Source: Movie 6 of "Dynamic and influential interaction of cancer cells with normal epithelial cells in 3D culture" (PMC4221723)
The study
The authors grow human breast cancer cells (MDA-MB-231, an aggressive basal-type line) together with non-cancerous epithelial cells (MDCK, a canine kidney line) in a reconstituted basement membrane gel (Geltrex). In this gel MDCK cells can form spheres whose basal side faces outward, so cancer cells can reach it. Live cells are filmed after about 7-12 days of culture.

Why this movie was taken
It is one of a set of time-lapse films of the two cell types in co-culture; this field contains a large mass of MDA-MB-231 cells and several small groups of MDCK cells. Green is GFP in MDA-MB-231 cells; red is membrane-targeted mCherry (mCherry-CAAX) in MDCK cells. Single panel, spinning disc confocal, 21 Z-planes 4 µm apart (80 µm range), deconvolved, one frame every 20 min. The printed clock runs from 0:00 to 16:40 h (the caption says 16 h). Scale bar 100 µm. The mixing ratio for this film is not stated; most co-cultures were 5:1 MDA-MB-231:MDCK.

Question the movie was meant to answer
How do the cancer cells and the epithelial cell groups move and change position relative to each other over time?

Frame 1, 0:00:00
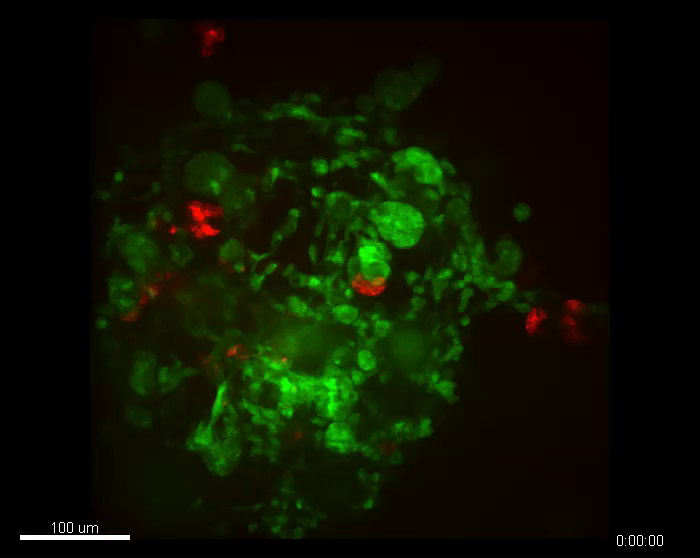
This co-culture pairs MDA-MB-231 cells, filled with GFP, with MDCK cells outlined by membrane-targeted mCherry, in a laminin-rich gel. MDCK cells normally hold together through E-cadherin junctions and polarize, with their basal, integrin-bearing side against the matrix and often a lumen inside [PMC3399788]. MDA-MB-231 cells are mesenchymal-like, have a silenced E-cadherin promoter [PMC6875428] and usually migrate singly or in loose streams by adhesion, actomyosin contraction and matrix remodelling. Because the outward-facing basal surface of an MDCK group is what a cancer cell would meet, the film asks whether the two populations approach, displace or mix with each other.

At the start, the cancer cells already form a loose colony at least 350 µm across, which the field cuts off on two sides. Many are elongated and linked in strands around cell-poor gaps, which suggests a migratory, matrix-engaged state, while others are packed into smooth, rounded bodies about 40–50 µm wide, probably multicellular clusters. The MDCK cells are a scattered minority in small groups, with no clear hollow sphere among them. One group, about 30 µm wide, caps a rounded cancer cluster inside the colony, a cancer-cell strand extends toward two groups beyond its edge, and another group lies alone beyond a different edge. Since this is a projection through depth, overlap alone does not prove contact, and one frame cannot show who is moving.

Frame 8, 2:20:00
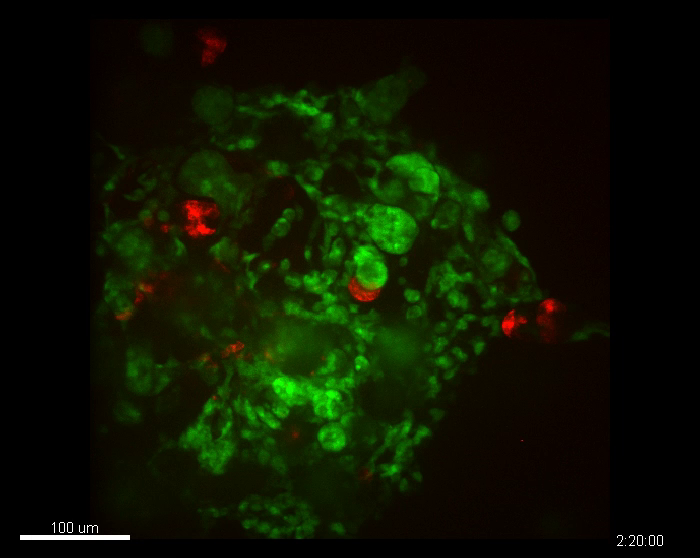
The cancer cells are rearranging within a colony that nearly keeps its overall outline, and they probably pull matrix and MDCK cells along as they do. Elongated MDA-MB-231 cells change neighbours and reshape strands, while the large rounded clusters persist, which fits weak, short-lived contacts among the motile cells and firmer cohesion in the clusters.

The clearest displacement is in the two MDCK groups outside the colony's edge. They shift inward together by about 21 µm with their spacing nearly kept, moving from the first frames on and fastest, at about 10–18 µm/h, between 1:20 and 2:00. Most other landmarks move only about 4–8 µm, so drift explains only part of this. Such joint movement suggests pulling through shared matrix or the adjoining cancer-cell strand: in basement-membrane gels, MDA-MB-231 spheroids draw matrix landmarks toward themselves, unevenly around their edge [PMC13768457]. MDCK migration remains possible. Elongated cancer cells now line the margin leading to these groups, and another lies beyond them.

By contrast, the MDCK cap stays with its rounded cancer cluster, strengthening the case for attachment. MDCK groups on the opposite side shift only 4–5 µm, with the general drift, while the solitary group beyond another edge comes about 7 µm toward the colony.

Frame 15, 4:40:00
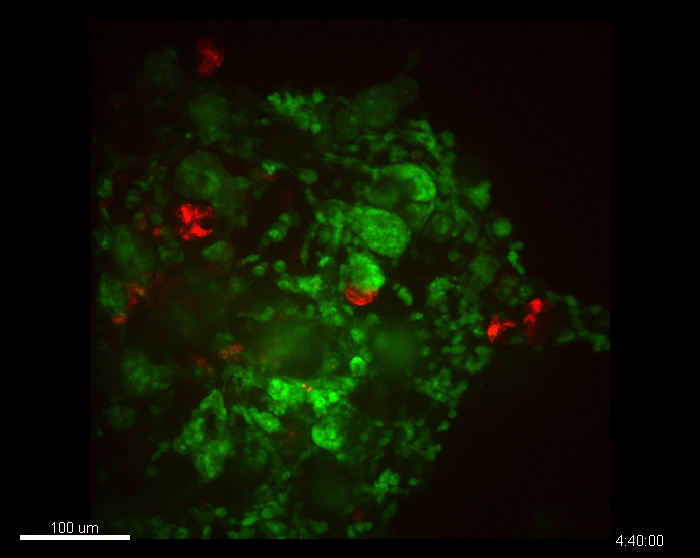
The colony is probably drawing its surroundings inward through shared matrix, since outlying cells approach it from more than one side. The two MDCK groups beyond the margin move in by another 12–14 µm with their spacing nearly kept, against about 5 µm for the capped cluster, though nearly all of this comes before 4:00 and they then almost stop. At another edge, a peripheral rounded cancer-cell body comes in by roughly 25 µm and the solitary MDCK group near it by about 10 µm. A uniform drift would not give such unequal displacements, although drift adds to them and own migration is not excluded.

Meanwhile cancer cells form a strand of several cells around and beyond the two MDCK groups, where there was only a thin process before. They seem to go past the groups rather than mix into them. Whether they left the colony or arrived from outside the field is unclear.

Inside, a large rounded cancer cluster elongates toward neighbouring cells, so even cohesive clusters are deformable. From about 2:40, two or three mCherry spots a few micrometres wide sit in a dense cancer-cell mass and stay there. They are probably fragments of MDCK cells, perhaps engulfed, though projection cannot show whether they are inside a cell. The MDCK cap stays on its cancer cluster as that cluster reshapes, which again favours adhesion over chance overlap.

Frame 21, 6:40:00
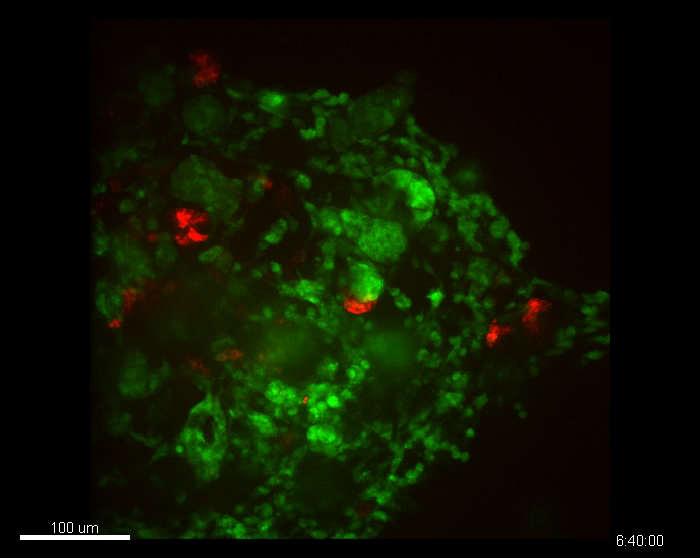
The motile cancer cells keep exchanging places, but inward movement has stalled on one side of the colony and not on another. The two MDCK groups at the margin shift only about 5 µm or less, no more than the capped cluster and the MDCK group on the far side, so most of this could be drift. The solitary MDCK group beyond another edge comes in by about 11 µm, more than its neighbours, and narrows its distance to the nearest rounded cancer body from about 49 to 41 µm. Any pulling by the colony is therefore local. Near the pair it may have weakened, or be balanced by the cancer-cell strand beyond them.

The cancer cells gather into a denser, nearly continuous rim leading to the pair. Along the opposite flank of the pair, chains and a few single cells extend past the former edge, consistent with outward migration. Inside, a small clump loosens and leaves one compact cell with thin processes, as expected of weak cohesion. The large cluster that had elongated now rounds up again and its surface becomes lumpier, suggesting reversible deformation.

On the far side, a thin arc of MDCK membrane about 150 µm long becomes distinct around a large dim cancer cluster. It is probably an MDCK sheet seen edge-on and coming into focus, so these cells are not only in compact groups. The MDCK cap moves with its cancer cluster, without visible intermixing.

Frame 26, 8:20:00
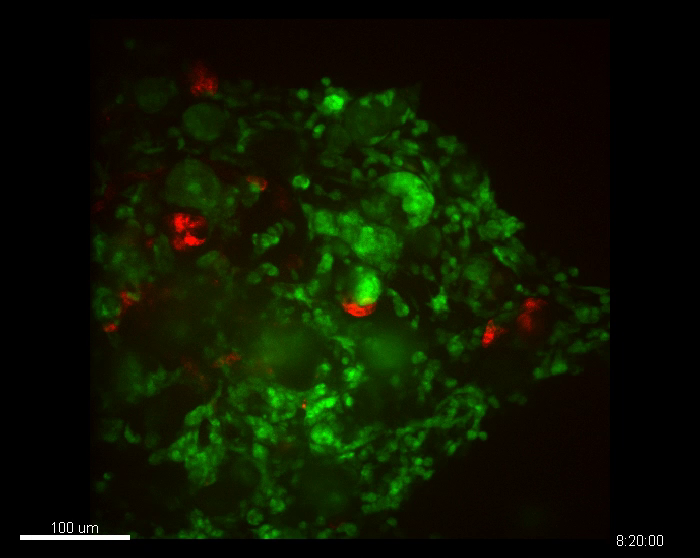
The cancer cells are migrating along the colony's margin much faster than the MDCK groups change position. A bright cancer cell or tight pair travels about 55 µm along one edge, roughly 33 µm/h, stretching on the way and becoming compact as it reaches a dim rounded cluster. Its neighbours do not share this movement, so it is active migration, probably along a surface of cells or matrix.

The cancer cells on another flank gather into a thick, curved chain and leave a cell-poor space behind it, while more cells appear around and beyond the two outlying MDCK groups. Those groups move inward only about 4 µm and the solitary group beyond another edge about 10 µm, while the capped cluster moves about 2 µm and the groups on the far side 4–5 µm. This favours weak, local pulling over uniform drift, without excluding MDCK migration.

Inside, a lumpy rounded cancer cluster broadens against the neighbouring mass, so their boundary is less distinct, though projection could mimic fusion. The MDCK cap stays in place, still without visible mixing.

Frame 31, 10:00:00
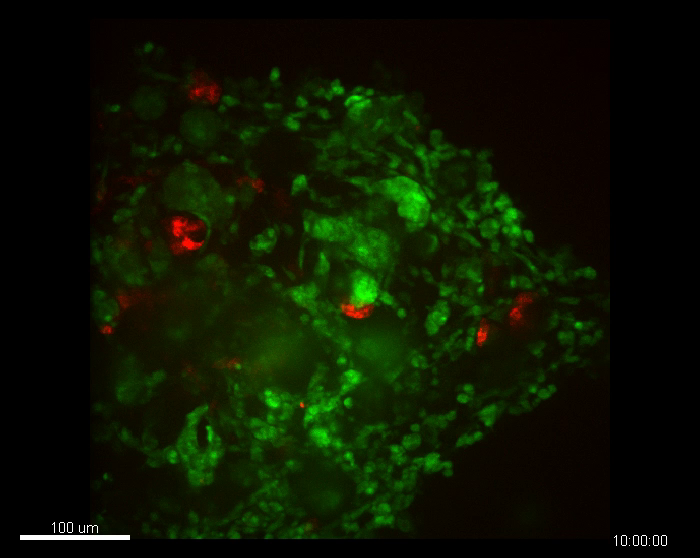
The cancer cells enclose the outlying MDCK pair as one flank of the colony spreads. The thick curved chain of the last interval opens into short files and scattered cells that advance some 35–65 µm along this flank and, by 10:00, meet the strand beyond the pair. The two MDCK groups now lie within a ring of cancer cells, though the projection cannot show contact. Cancer cells also appear beyond the solitary MDCK group at another edge, so that it too is being passed.

The single MDA-MB-231 cells keep streaming around more cohesive bodies, and their arrangements come and go within about an hour. Beside the large crescent-shaped cancer cluster, elongated cells align in parallel files between it and the margin. One file briefly extends toward a small cluster nearby, then breaks up, while the crescent hardly moves. This looks like guidance by cluster surfaces or aligned matrix, with weak cell-cell contacts. The bright migrant near the dim cluster is replaced by several smaller cells, probably because it was a tight group that separated.

The pair shifts inward another 6–9 µm and the solitary group 5–7 µm, against 2–3 µm for the capped cluster, so weak inward pulling remains plausible, though MDCK migration is not excluded. The MDCK cap stays in place, while its cancer cluster begins to look lumpier.

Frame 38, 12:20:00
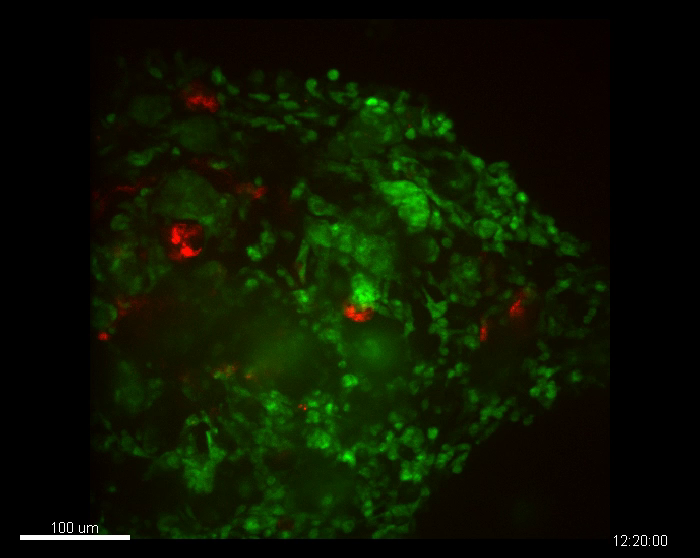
The cancer cells are loosening some of their cohesive clusters, and the MDCK groups around them do not all stay equal. A small oval cancer cluster between the capped cluster and the two outlying MDCK groups lengthens, becomes ragged by about 11:20, and is star-shaped with pointed processes by 12:00. The capped cluster also loses its smooth face and looks granular, and a file of elongated cells runs from its base. This probably reflects weakened cell-cell cohesion and protrusions gripping the matrix, a likely way for compact clusters to release migrants. The large crescent stays put but grows lumpier, while elongated cells form a file along its outer face from about 11:20 that largely persists. That strengthens the case for surface or matrix guidance.

The nearer outlying MDCK group shrinks to a narrow sliver, losing more than half of its bright area while its edge stays sharp. It may be losing cells or sinking out of the imaged depth, and the frames do not separate these. The pair moves only about 3–4 µm, so its approach has stalled again. The solitary group shifts about 8 µm, but the far-side MDCK groups share 6–7 µm of this, so drift explains most of it, and cancer cells now lie on most sides of it. The MDCK arc around the dim cluster becomes clearer, and the cap stays beside its cluster.

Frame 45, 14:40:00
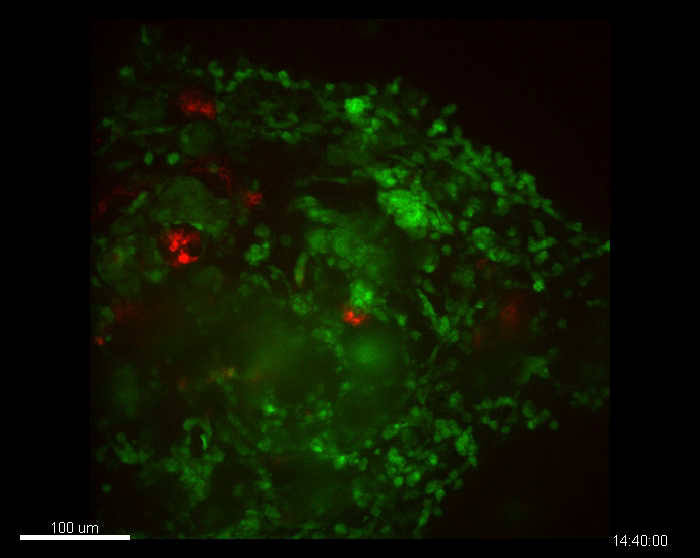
The cancer cells remain the mobile population, while the MDCK groups show little movement of their own. MDCK groups across the field, including the cap and those on the far side, share a shift of roughly 4–8 µm in nearly the same direction, so sample drift explains most of it. The farther outlying group fades and broadens, as a group leaving focus would, and many cancer cells nearby dim, while the MDCK arc around the large dim cluster grows clearer and shows separate membrane outlines. A change in depth fits both. The nearer outlying group, already a sliver and briefly overlain by a cancer cell near 13:20, almost disappears, and here loss of cells cannot be excluded.

Against that drift, cancer cells on the flank beyond the large crescent spread outward by about 10–15 µm into a loose, beaded margin of compact cells, consistent with active migration. The crescent loses its smooth face from about 13:20 and becomes a ragged oval in which single cells stand out, probably because cohesion weakens, though depth may contribute. The star-shaped cluster draws out into a strand, supporting the idea that clusters can loosen into migratory files. One elongated cancer cell near the capped cluster carries mCherry along its body, either taken-up MDCK material or an MDCK cell lying over it. The cap stays beside its cancer cluster but loses about a third of its bright area.

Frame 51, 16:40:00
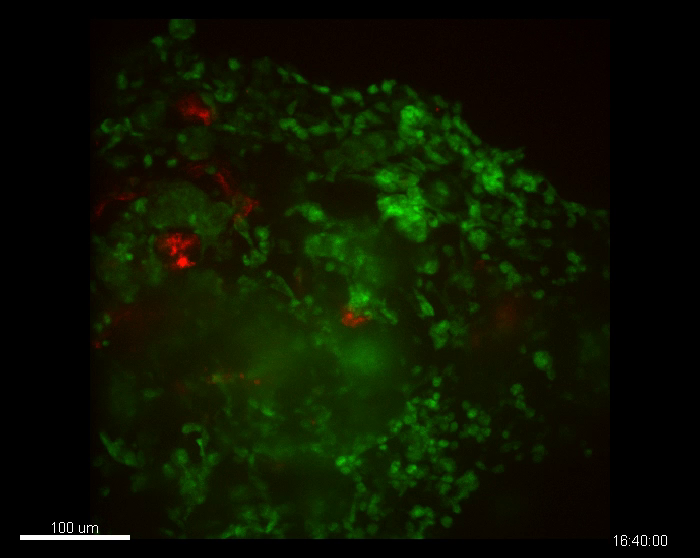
The cancer cells keep migrating as singles and small groups, and their clusters can compact as well as loosen. A bright cancer-cell group stays still until about 15:00, then travels some 50 µm along the margin at about 30 µm/h, becoming less compact. Cells ahead of it gather into a clump from about 15:20, and parts of this flank spread outward by roughly 10–20 µm. The strand from the star-shaped cluster separates into an elongated cell and a compact clump. Near the outlying MDCK groups, the cancer-cell chain breaks into scattered cells, while a ragged patch rounds up by 15:40. Cohesion therefore probably varies locally and reversibly.

Most MDCK groups shift only a few micrometres, and the cap stays beside its cancer cluster, dimmer and ragged. On the far side, the arc of MDCK membrane around the large dim cluster becomes nearly continuous by 15:40. The patch at its end moves about 10 µm and spreads along the cluster toward an elongated cancer cell. This suggests an MDCK sheet extending or being pulled over the cluster, although coming into focus could add to it. The outlying pair is now a faint blur. Over the film, cancer cells mostly rearrange around MDCK groups and none is seen scattering, but the fate of those that faded is unknown.

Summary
The MDA-MB-231 cells form a mobile population that repeatedly joins and leaves clusters, whereas the MDCK cells stay together, as expected from stronger junctions. Until about 4:00, two MDCK groups outside the colony move inward by roughly 33 µm, far more than the capped cluster does, while cancer cells extend around and beyond them. Traction through shared matrix is a probable cause, since MDA-MB-231 spheroids draw basement-membrane gel inward, unevenly [PMC13768457], but MDCK migration is possible. The pair's approach then becomes slow and intermittent, while a solitary MDCK group at another edge keeps coming in.

From about 6:40, cancer cells travel along the margin in files and small groups, the fastest at about 30–35 µm/h, and the colony spreads outward. One flank advances 35–65 µm between 8:20 and 10:00 and closes a ring of cancer cells around the outlying pair. Smooth cancer clusters become lumpy or ragged from about 10:00, although other cells compact again by 15:40. On the far side, an arc of MDCK membrane about 150 µm long becomes steadily clearer around a dim cancer cluster. The MDCK cap stays beside its cancer cluster to 16:40, though both become smaller and less regular. Late blurring and dimming probably include a change in depth.

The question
The movie answers it partly. Cancer cells rearrange, pass around MDCK groups and spread outward, while some MDCK groups come closer to the colony's interior. Comparing 0:00, 4:40 and 12:20, the nearer outlying group goes from about 154 to 127 to 118 µm from the MDCK cap. The solitary group also approaches the cap by nearly 30 µm by 16:40, and cancer cells come to surround it too, but the large group on the far side does not approach, so convergence is uneven. No MDCK group is seen scattering, yet the nearer outlying group shrinks from about 6:40, mostly while still sharp, and has almost vanished by 14:40, so its survival is unknown. Projection prevents proof of contact, and drift, focus change and unseen matrix leave the driving force unresolved.

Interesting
First, cancer cells spread outward while peripheral MDCK groups move inward. Cancer-cell traction on matrix could produce both. I am fairly sure of the opposite movement, but not of its cause. Beads in the gel would map strain; inhibiting myosin in cancer cells alone, or cutting the connecting strand, would test it.

Second, the MDCK arc on the far side encloses a dim cancer cluster and the large MDCK group, beside which a round dark space shows by 12:20. The arc could be the wall of a large cyst coming into focus, or a sheet spreading over the cluster; the dark space could be a lumen, a vacuole or an unlabelled cell. I am sure the arc becomes clearer, but not why. Deeper Z-stacks with podocalyxin, ZO-1 and laminin staining would distinguish these.

Third, some MDCK material may enter cancer cells. mCherry spots sit in a dense cancer mass from 2:40 until about 13:00, an elongated cancer cell carries mCherry from about 11:40, and the nearer outlying group shrinks once cancer cells surround it. Engulfment, overlap in depth and loss from the imaged volume all fit; confidence is low. Single optical sections with a lysosome marker and a death reporter in MDCK cells would decide.

